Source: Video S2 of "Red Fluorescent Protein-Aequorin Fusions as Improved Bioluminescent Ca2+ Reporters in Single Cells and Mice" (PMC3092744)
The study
The authors fuse aequorin to orange and red fluorescent proteins, compare the fusions, and test one of them, tdTA (tandem-dimer Tomato-aequorin), as a calcium probe in cultured cells and in mice.

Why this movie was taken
It tests tdTA in a mouse mesencephalic neuron in primary culture (from 17-day fetuses), transfected with tdTA and loaded with the cofactor coelenterazine. Left panel ("Fluorescence"): tdTomato fluorescence, showing where the probe is expressed. Right panel ("Bioluminescence"): light emitted by the probe without excitation, collected in the dark with a photon-counting camera; aequorin emits when it binds calcium, and each molecule emits only once. Both panels are grayscale. The label "50mM K+" refers to high-potassium saline, used to depolarize the neuron. The printed clock (minutes:seconds) runs from 00:00 to 03:08 over 48 frames, about 4 s apart. 40x objective; no scale bar visible.

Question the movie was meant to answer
Does the probe's bioluminescence change when the neuron is exposed to high potassium, and if so, when and where in the cell?

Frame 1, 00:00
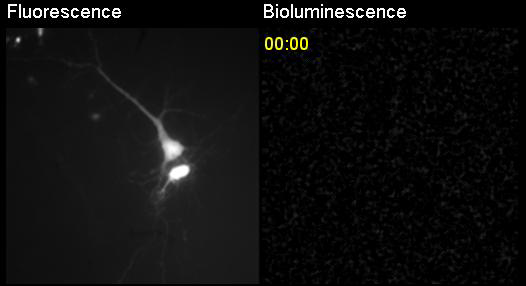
This mesencephalic neuron is filled with tdTA, whose tdTomato fluorescence outlines a cell body, one thick tapering process that branches far from it, and several finer neurites. A compact, much brighter oval body lies against the soma; it is probably a second, strongly expressing cell, perhaps a rounded, unhealthy one, but this frame cannot settle that.

At rest, a neuron normally holds cytosolic calcium near 100 nM by pumping it out or into stores, against millimolar calcium outside. Its potassium gradient keeps the membrane negative and most voltage-gated calcium channels shut. Raising external potassium to 50 mM should collapse much of that gradient, depolarize the membrane and open those channels. Calcium entering would bind aequorin's EF-hands and trigger oxidation of coelenterazine, with energy passing to tdTomato, which emits. Because this reaction rises steeply with calcium and uses up each probe molecule, the light reports both calcium level and remaining probe.

For now the neuron appears to be at rest: no potassium label is shown, and the bioluminescence panel has only scattered background, with no outline of soma or neurites. The probe is clearly present, so the darkness fits low calcium, although unloaded or already spent aequorin would look the same until the neuron is challenged.

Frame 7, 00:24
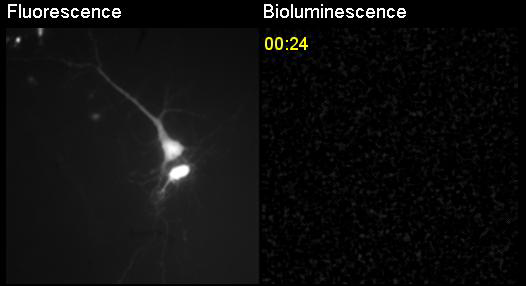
[clock 00:24] The neuron stays at rest: over these 24 seconds neither the soma, the thick process nor the bright neighbouring body emits light above the scattered background, and no potassium label has appeared. Cytosolic calcium therefore probably stayed low throughout, with no rise large enough or long enough to detect. Small or brief rises, such as those from a few spontaneous action potentials, could still be missed, because aequorin responds weakly near resting calcium and few photons reach the camera in each frame.

The silence of the bright body is informative, though not decisive. A dying, leaky cell flooding with calcium should glow if its aequorin were still charged, so it is either holding calcium low or has already spent its probe. Its tdTomato fluorescence cannot tell these apart, since the fluorophore stays bright after aequorin is consumed. This quiet stretch is the baseline against which the potassium response can be judged.

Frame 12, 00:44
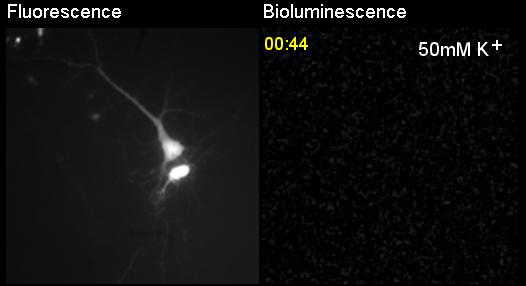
[clock 00:44] The neuron is now being challenged with 50 mM potassium, but it has not visibly responded. The label first appears in this frame, and neither the soma, the processes nor the bright neighbouring body emits light above the scattered background. The resting baseline therefore held for about 40 seconds before the label.

The silence at onset says little about excitability. Voltage-gated calcium channels open within milliseconds of depolarization, far faster than the 4 seconds between frames, so a lag here would more likely come from the saline reaching and mixing around the cell. The label may mark the start of delivery rather than the moment potassium at the membrane reaches 50 mM. Calcium may also have begun to rise but still be too low for aequorin, whose steep calcium dependence hides small increases. Spent or uncharged probe remains possible; light in the coming frames would rule that out for whichever cell emits it.

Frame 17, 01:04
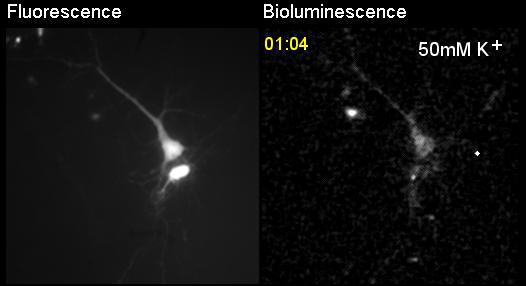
The neuron now responds to potassium: calcium has risen enough for tdTA to emit along the thick process, the soma and the neurites beyond it. This proves that the neuron held charged, unspent probe. Depolarization probably opened voltage-gated calcium channels over much of the membrane, with store release possibly adding to the influx, as in cultured hippocampal neurons given 50 mM potassium, where blocking ryanodine receptors shrank the response (PMC9795003).

A faint precursor came first. About 8 seconds after the label, at 00:52, two spots on the distal neurites below the soma flashed, and the soma gave a very weak glow that lasted through 00:56 and then sank back near background. This may be a first, brief calcium rise, perhaps from spiking as potassium began to arrive. At 01:00 the brightest emitter was a small, weakly fluorescent structure beside the thick process, joined by a fainter spot near it, the distal spots and another distal neurite; by 01:04 the small structure outshines the soma. Thin compartments have much membrane for little cytosol, and in hippocampal neurons the dendritic signal also rises first (PMC9795003), but earlier arrival of the saline would give the same order. The small structure could be a varicosity or a fragment of another cell.

The intensely fluorescent neighbour gives only weak, patchy light for its abundant tdTomato, so its calcium is rising later or less of its aequorin is charged.

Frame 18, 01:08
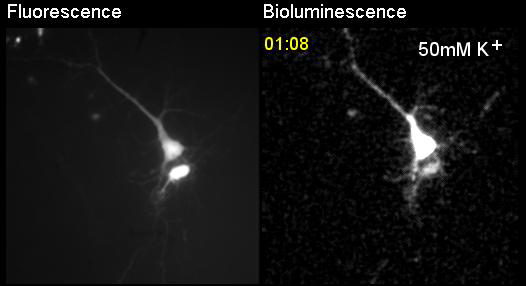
The neuron's calcium response has surged within one 4-second interval: the soma and base of the thick process have gone from a dim glow to display saturation, and the rest of that process and the fine neurites around the soma also emit more. Calcium probably kept entering through depolarized membrane. Because aequorin's light rises roughly as the second to third power of calcium, a modest further rise could produce this jump. The thick soma also holds more probe, so its dominance need not mean that its calcium exceeds that in the neurites.

The bright neighbouring body now emits from its own oval outline, so it does hold usable aequorin. It still glows less than the saturated soma despite brighter tdTomato, suggesting lower calcium or a smaller charged fraction.

The small early emitter has lost more than half of its light while the neuron brightens, and the fainter spot near it has dropped even further. Calcium there fell or the probe was largely consumed; in saturating calcium, aequorin's light halves in about a second (PMC7660078). Their separate time course suggests compartments or fragments handling calcium independently.

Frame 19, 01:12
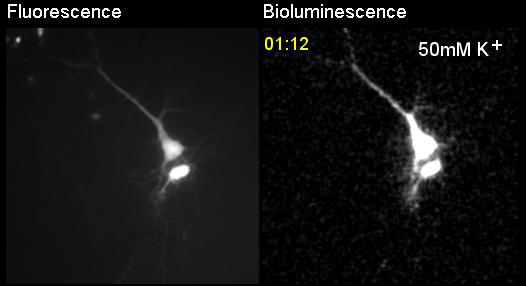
The neighbouring body has now joined the response in full: its calcium has climbed enough within 4 seconds to take tdTA from a patchy glow to display saturation across most of its oval. It therefore held plenty of charged probe, and its weaker light at 01:08 is better explained by a later calcium rise than by the smaller charged fraction I suggested. Its darkness at rest also argues against a leaky, dying cell. The delay could reflect its compact shape, with little membrane for its volume, fewer calcium channels or later saline arrival.

The neuron's main compartments are near their visible peak. The soma stays saturated, so its calcium could be rising or falling unseen, while the thick process has brightened by roughly a fifth along its middle and the thin side branch at its base holds its glow. Only some of the finest compartments are already fading: the small early emitter is nearly dark, and the distal neurite and the beaded neurites beside the soma have dimmed. Either their small stock of aequorin is running out or calcium there is falling as channels inactivate and pumps clear it, but thinness alone cannot explain the pattern, since the side branch is thin too.

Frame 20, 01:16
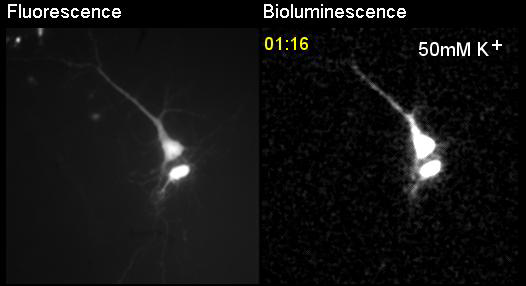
The neuron's light is now falling in its larger branches too: the thick process has lost about a third of its light along most of its length, and the side branch and the neurites below the soma have dropped by more than half, although the potassium label is still on. The soma remains saturated, but its saturated area has shrunk by about a third, withdrawing from the base of the thick process and the lower pole, so the decline is probably reaching the cell body's margins.

This thin-to-thick order fits calcium rising higher in fine compartments and burning through aequorin sooner, or being cleared faster there by membrane pumps and exchangers. However, a uniform decay would look similar, because thin processes hold less probe and drop out of view first, while saturation hides loss in the soma and its glow spills over the nearest neurites. Diffusion of charged probe from the soma is probably too slow to refill a long process within seconds.

The neighbouring body stays saturated and its bright area is fuller, consistent with its later start.

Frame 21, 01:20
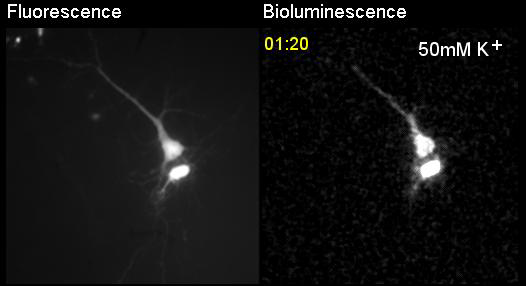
The neuron's cell body is now past its peak: most of it has dropped just below display saturation, leaving a patchy interior with some parts still saturated. The base of the thick process, which had already left saturation 4 seconds ago, is now only moderately bright, and the rest of the process has lost about another 40% of its light. The decline is therefore cell-wide, which strengthens the possibility that all compartments decay together and the thin ones simply drop from view first.

The potassium label is still on, so the fall probably does not reflect washout. Calcium channels may be inactivating while pumps, exchangers and mitochondria clear calcium; given aequorin's steep dependence, halving calcium would cut light four- to eightfold. Probe consumption would also dim the cell even if calcium stayed high. The soma's patchiness is probably photon noise rather than calcium microdomains.

The neighbouring body remains saturated, with almost unchanged extent, so the two cells' responses are out of step, as its later start would predict.

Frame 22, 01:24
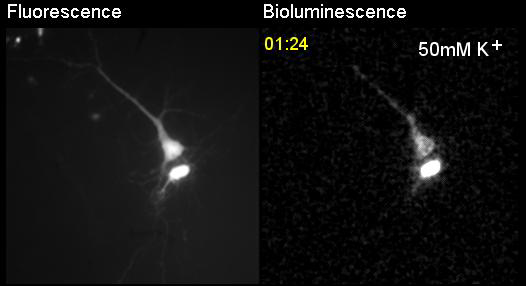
The neuron's cell body is now losing its calcium signal quickly: within 4 seconds the soma has gone from partly saturated to a moderate glow, still nearly twice as bright as the base of the thick process. It has lost at least 38% of its light, against roughly 25-32% along the process and its base, and the process's far half is now faint and broken. A slightly larger loss in the soma is possible, but saturation hid its true starting level and the process is dim, so this barely tests whether all compartments decay together.

Soma, base and process now glow roughly in proportion to the tdTomato each contains. If the display is linear, light per probe molecule is therefore similar in all three, which fits one calcium level and one charged fraction across the cell. The soma's centre looks slightly dimmer than its rim, but at this step photon noise could do that.

The neighbouring body stays saturated under the same potassium, so the neuron's fall reflects its own calcium handling or probe use, not a general end of the stimulus.

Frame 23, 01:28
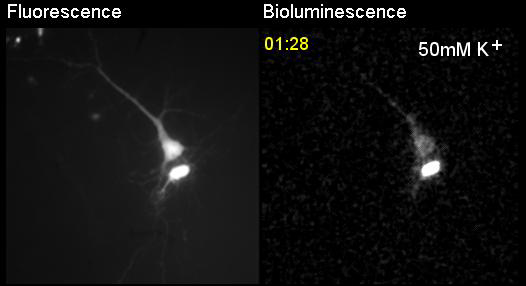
The neuron's calcium signal keeps running down at a steady fractional rate: the soma and the base of the thick process each lose about a third of their light in these 4 seconds, and the process itself nearly as much, its far end now little above background. For the soma that is close to the previous step, so there is no sign yet of a slowing tail, and the whole neuron is fading together. A common rate fits calcium falling through the cell, or its charged probe being used up everywhere at the same pace; emission alone cannot separate these.

The soma's centre is now about a sixth dimmer than its rim, although its tdTomato is brightest there because the cell is thickest. This lies where a nucleus would be expected, so nuclear calcium or charged probe may be falling faster than in the surrounding cytoplasm; one frame alone could still be photon noise.

The neighbouring body remains saturated, but its saturated area has shrunk by about a quarter, the first clear loss since it filled. Its light has probably begun to fall too, several seconds behind the neuron's, in keeping with its later start. The potassium label is still on.

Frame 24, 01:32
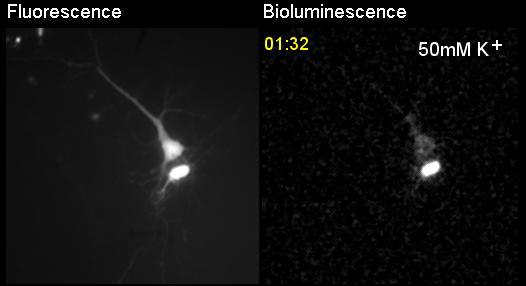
The neuron's decline has not yet slowed: the soma and the base of the thick process have again lost about a third of their light since 01:28, the same fraction as in the step before, so the smaller visible drop only reflects the lower starting level. Since 01:24 the soma has been halving about every 7 seconds. The rest of the process is reduced to faint, broken traces, so its calcium signal is nearly lost in the background.

A steady fractional fall with the potassium label still on would fit calcium channels inactivating while pumps and exchangers clear calcium, and a shrinking pool of charged probe could produce the same curve. The remaining glow shows that the soma has not used all its aequorin and that calcium there is probably still above rest, since this cell was dark before potassium. The soma's dim centre has deepened to about 70% of the rim, which makes photon noise a less likely explanation.

The neighbouring body remains saturated over a smaller area with a softer edge, which supports the start of decline suggested at 01:28; saturation still hides how far its interior has fallen.

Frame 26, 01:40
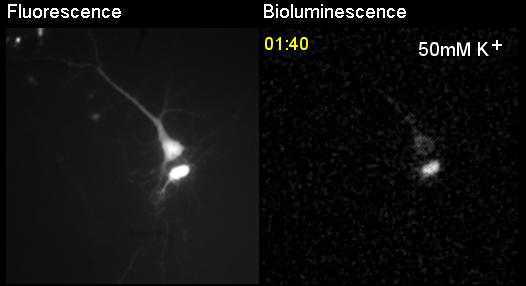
The neighbouring body has now clearly passed its peak: its light, still saturated but pinched at 01:36, has fallen below saturation by 01:40, leaving a patchy oval. It reached saturation about 4 seconds after the soma but left it about 16 seconds later, so the later start I invoked cannot by itself explain its lag. With much more tdTomato, it probably holds more probe and peaked further above the display limit, so even an equally fast decay would take longer to show; slower calcium clearance or slower probe use are alternatives.

The neuron's decline is now slowing: the soma loses about a fifth of its light per 4 seconds, against a third before. A slowing fall would fit transient channels closing while a smaller, persistent influx is balanced by extrusion, or light following a shrinking probe pool. The soma's centre stays at about 70% of its rim across this interval, as it was at 01:32, so the pattern is a lasting one and not just photon noise. It probably marks the nucleus. Partial exclusion of a fusion this large is not favoured, because tdTomato shows no dip there and the contrast was nearly absent when the response began; lower calcium or faster loss of charged probe in the nucleus fits better.

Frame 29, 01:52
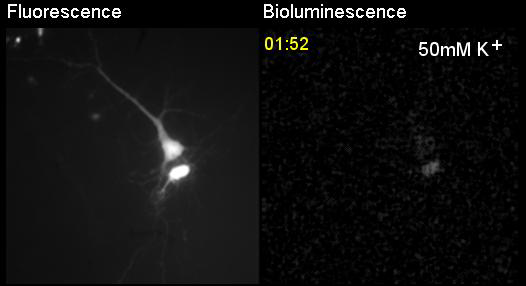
The neighbouring body is now in its own decline: over these 12 seconds its glow drops to a little over a third, from bright to a dim, patchy oval. The neuron's soma fell through the same brightness range in the same time, from 01:24 to 01:36. Once visible, the neighbour's decay is therefore no slower than the neuron's was, so a higher, hidden peak from its larger probe content, together with its later start, can account for its lag. Slower clearance is not needed, although its behaviour while saturated is unknown.

The neuron's soma has halved again but is still distinctly above background, while the thick process is lost beyond its base. At this stage the neighbour is falling faster than the neuron, whose decline has slowed. With the potassium label still on, calcium has probably fallen toward rest, charged aequorin is running out, or both.

The soma's centre stays dimmer than its rim in each of these frames, by an amount that varies with the low counts. The nucleus therefore probably has lower calcium or less remaining charged probe than the cytoplasm around it.

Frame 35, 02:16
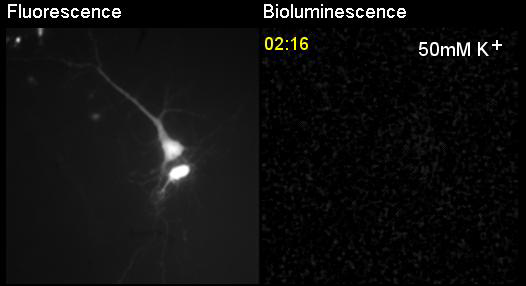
Both cells have faded close to background under continued potassium, but neither is silent. The neighbour fell fastest, halving about every 8 seconds until 02:00, and by 02:12-02:16 it gives only a faint excess with no clear outline. The soma lost about half of its light between 01:52 and 02:08 and has since levelled off at a very weak glow, which stands out from background mainly when several frames are averaged. In these averages it still comes from the rim of the soma, with almost nothing from the probable nucleus.

Such a weak, level glow would fit a modest calcium plateau, with persistent influx balanced by pumps and exchangers. In other neurons, sustained potassium depolarization keeps calcium raised for as long as it lasts, largely through L-type channels, with N- and P/Q-type channels and NMDA receptors contributing (PMC7711227). Aequorin would report a plateau only dimly, especially with its charged pool depleted. Another calcium rise bringing light back would show that charged probe remains.

The fluorescence panel cannot show whether either cell has lost protein or lysed: it never changes, and excitation would swamp photon counting, so it is probably a still reference image.

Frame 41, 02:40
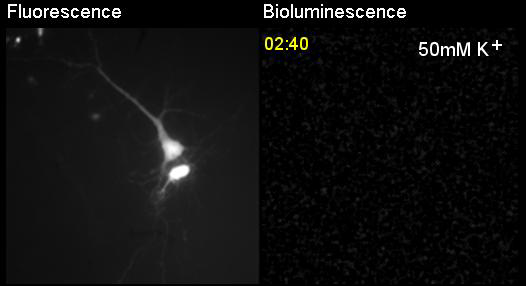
The neuron gives no second calcium response, and its residual light keeps fading while the potassium label is still on. The soma's weak glow holds nearly level from 02:16 to about 02:24, then drops by more than half, leaving at 02:32-02:40 a trace visible only when frames are averaged. The neighbouring body follows a similar course, with a weak excess at its position throughout this interval. Both cells are thus still emitting slightly almost two minutes after the label appeared.

Such a long, weak tail would fit calcium staying slightly above rest, with a small persistent influx balanced by extrusion, or a nearly spent probe pool reporting calcium that is still raised. The lack of any renewed flash argues against large calcium oscillations only if charged aequorin remains. Sustained depolarization would also be expected to suppress spiking, as 10 mM or more external potassium does in cultured cortical neurons (PMC7711227), but membrane voltage is not measured here.

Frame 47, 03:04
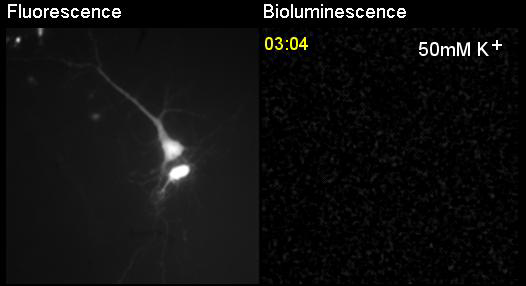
Neither cell flashes again; their last traces of light run out instead. Averaged frames show a slight excess over the soma and the neighbouring body until about 02:48 and a marginal one at 02:56-03:00; by 03:04 both are at background, although the potassium label remains on. The main response was therefore a single transient in both cells, preceded by a faint precursor in the neuron and followed by a tail of more than a minute that decayed before the labelled stimulus ended.

This silence resembles the resting baseline, but the two need not mean the same thing. Before potassium, the cells were dark while holding charged probe, so calcium was probably low. Now they could be dark because channel inactivation and clearance have returned calcium near rest, because a modest plateau lies below detection, or because most aequorin is spent. Permeabilizing the cells in high calcium at the end would show how much charged probe remained; no such step appears here, so the fall cannot be divided between calcium recovery and probe consumption.

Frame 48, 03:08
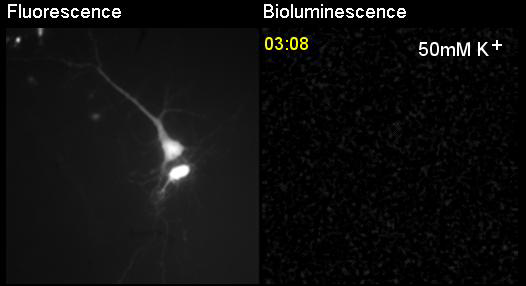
Neither cell changes in these last 4 seconds: the soma, processes and neighbouring body stay at scattered background with the potassium label still on, so the recording ends without a second large calcium rise.

For the question posed, the neuron's tdTA was silent at rest. A faint precursor in distal neurites and soma came about 8 seconds after the label, small outlying structures lit strongly at 16 seconds, and the thick process, soma and neurites lit together at 20 seconds, with the neighbouring body reaching its full glow seconds later. That timing fits depolarization opening voltage-gated calcium channels across much of the membrane, although no channel blocker or calcium-free saline tests this here, and solution exchange alone was not controlled for. The light reports the onset and spread of the calcium rise better than its end: because each aequorin emits only once, the final darkness cannot show whether calcium has recovered or the cells could respond again.

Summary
At rest, a neuron keeps cytosolic calcium low and most voltage-gated calcium channels shut. High potassium should depolarize the membrane, open these channels and let calcium in, which triggers tdTA's one-time light emission. Here the neuron and its brighter oval neighbour stayed dark through the baseline. About 8 seconds after the 50 mM potassium label appeared at 00:44, two distal spots and, very faintly, the soma emitted (00:52-00:56). A small structure beside the thick process lit at 01:00, and the neuron's process, soma and neurites followed by 01:04. The soma reached display saturation at 01:08 and the neighbour at 01:12. Some of the finest neurites were fading by 01:12 and the whole neuron by 01:16-01:20. The soma was clear of saturation by 01:24, halved about every 7 seconds to 01:32, then more slowly. The neighbour left saturation by 01:40 and fell as steeply as the neuron had. Weak tails lasted in both cells to about 02:48, and both were dark by 03:04 with the label still on. Channel inactivation, calcium clearance and aequorin consumption could each have contributed to the decline.

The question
Yes: the probe's light rises strongly, but transiently, after high potassium. The frames from 00:00 to 00:48 show the dark baseline, 00:52 to 00:56 a faint precursor, 01:00 to 01:12 the main onset in processes, soma and neighbour, and 01:16 to about 02:48 the decline. The movie answers when and where light appears, at 4-second resolution. It answers only partly what this says about calcium. Saturation hides the peaks, thin processes hold less probe, and irreversible consumption means the final darkness cannot show calcium recovery. The sequence supports a depolarization-driven calcium rise, but without a solution-exchange control, channel blocker or calcium-free saline, it does not establish cause or route.

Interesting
1. Outlying structures led. Distal spots and the soma flickered at 00:52, and the small structure beside the process lit at 01:00, outshone the soma at 01:04 and had lost more than half its light by 01:08. It may be a varicosity with fast calcium entry and clearance, or another cell's fragment that spent its probe. The timing is clear; its identity is a guess. Faster imaging with a reversible calcium indicator, local potassium application and a neurite stain would test this.

2. The neighbour left saturation about 16 seconds after the neuron, yet then dimmed just as steeply through the same brightness range. A later start and a higher hidden peak from its larger probe content could explain the lag without slower clearance. I am confident of the lag, but not its cause or the cell's type. Unsaturated counts, and lysing both cells in high calcium to measure remaining probe, would decide; marker staining would identify it.

3. As the soma dimmed, its centre darkened faster than its rim, from nearly equal at 01:04 to about 70% at 01:32-01:40 and almost nothing after 02:00, although tdTomato is brightest there. This is probably the nucleus, with lower calcium or faster loss of charged probe. In cultured hippocampal neurons, resting nuclear calcium is slightly lower than cytosolic (PMC9795003), but calcium crosses the nuclear envelope freely (PMC1950097), so a large lasting calcium difference would be surprising. I am confident of the pattern, not its cause. A nuclear stain and a reversible indicator confined to the nucleus would test this.

